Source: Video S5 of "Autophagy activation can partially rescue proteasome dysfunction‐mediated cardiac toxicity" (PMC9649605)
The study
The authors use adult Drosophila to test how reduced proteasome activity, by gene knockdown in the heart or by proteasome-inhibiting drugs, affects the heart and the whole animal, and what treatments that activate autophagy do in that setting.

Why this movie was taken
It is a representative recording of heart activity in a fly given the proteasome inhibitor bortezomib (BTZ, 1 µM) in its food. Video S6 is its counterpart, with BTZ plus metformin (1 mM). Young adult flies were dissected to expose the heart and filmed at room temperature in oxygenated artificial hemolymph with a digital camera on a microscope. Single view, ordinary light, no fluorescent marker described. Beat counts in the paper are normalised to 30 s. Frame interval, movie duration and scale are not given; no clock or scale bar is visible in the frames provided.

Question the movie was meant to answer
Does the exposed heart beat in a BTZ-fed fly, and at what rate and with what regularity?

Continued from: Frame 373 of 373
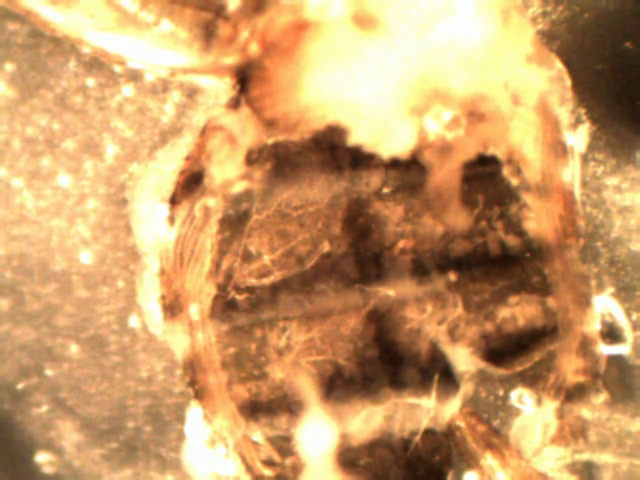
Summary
The adult fly heart is a muscular tube along the dorsal midline. Pacemaking and calcium cycling make its cardiomyocytes shorten, and elastic wall and suspending fibres then reopen the lumen. Here the midline strip from thorax to abdominal tip beats 24 times, with peaks near frames 6, 26, 41, 51, 64, 82, 108, 143, 154, 163, 184, 193, 203, 232, 240, 250, 260, 269, 293, 307, 318, 346, 356 and 368. No clock is shown, so times are frame numbers. Each systole lasts about three or four frames and narrows the strip near the thorax by roughly a tenth to a fifth. Behind the transverse band, tissue on both sides converges on the midline, and the rear margin is pulled inward and forward at nearly the same time. Strength and duration hardly change, but the rests between beats vary several-fold, the longest lasting from about 111 to 141. A loose structure, probably visceral or appendage muscle, repeatedly reaches in and withdraws from about 83, without a consistent relation to the beats. A tracheal loop beside the heart is jerked inward by the beats and, from about 240 onward, comes to rest nearer the midline.

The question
Yes, the exposed heart of this bortezomib-fed fly beats: 24 times in 373 frames. The rhythm is irregular. Gaps between onsets range from 8 to 34 frames (median 12, mean about 16, standard deviation about half the mean), with quick runs such as 232–269 broken by long diastoles of some 24 to 34 frames. The rate in seconds cannot be read, because the frame interval is unknown. If systole here lasts the 0.2–0.28 s reported for young wild-type hearts (PMC5459509), 24 beats would take roughly half a minute, slower than their usual 1–3 Hz; this is a guess, since the drug could change systole itself. The metformin counterpart (Video S6) shows about 59 beats in 386 frames with more even gaps (median 7), and the control-genotype heart (Video S1) beats about every third frame, close to the limit of its sampling. These comparisons fit a slower, less regular heart with bortezomib alone, but they are single flies with unstated frame intervals, and Video S1 is not an untreated match, so the cause is not shown. The link between this file and the bortezomib caption is also not fully certain.

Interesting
1. The irregularity lies in diastole, not systole: contraction strength and length stay nearly constant while rests stretch. Pacemaker currents or calcium recovery may be disturbed more than the sarcomeres. The pattern is certain in this fly; the mechanism is a guess. A cardiac calcium or voltage reporter in vehicle and bortezomib flies, filmed at high speed, would test it.

2. The loose structure reaches, holds and withdraws (for example 140, 175, 309 and 347), often with the heart at rest. It may be active visceral or appendage muscle. I am sure it moves independently at least sometimes and unsure what it is. Muscle-specific GFP, or removing the tissue and refilming, would test this.

3. The tracheal loop ratchets toward the midline with successive late beats and slides partly back during a long rest, while the broader sheet returns almost fully. Heart pulling on a loosening attachment would do this; slow muscle shortening is an alternative. The displacement is fairly certain, the cause is not. Stopping the heart and watching whether the loop recoils would separate them. The bright tissue edge bordering the thorax also changes shape, around 128–150 and again near 309, for reasons not shown.

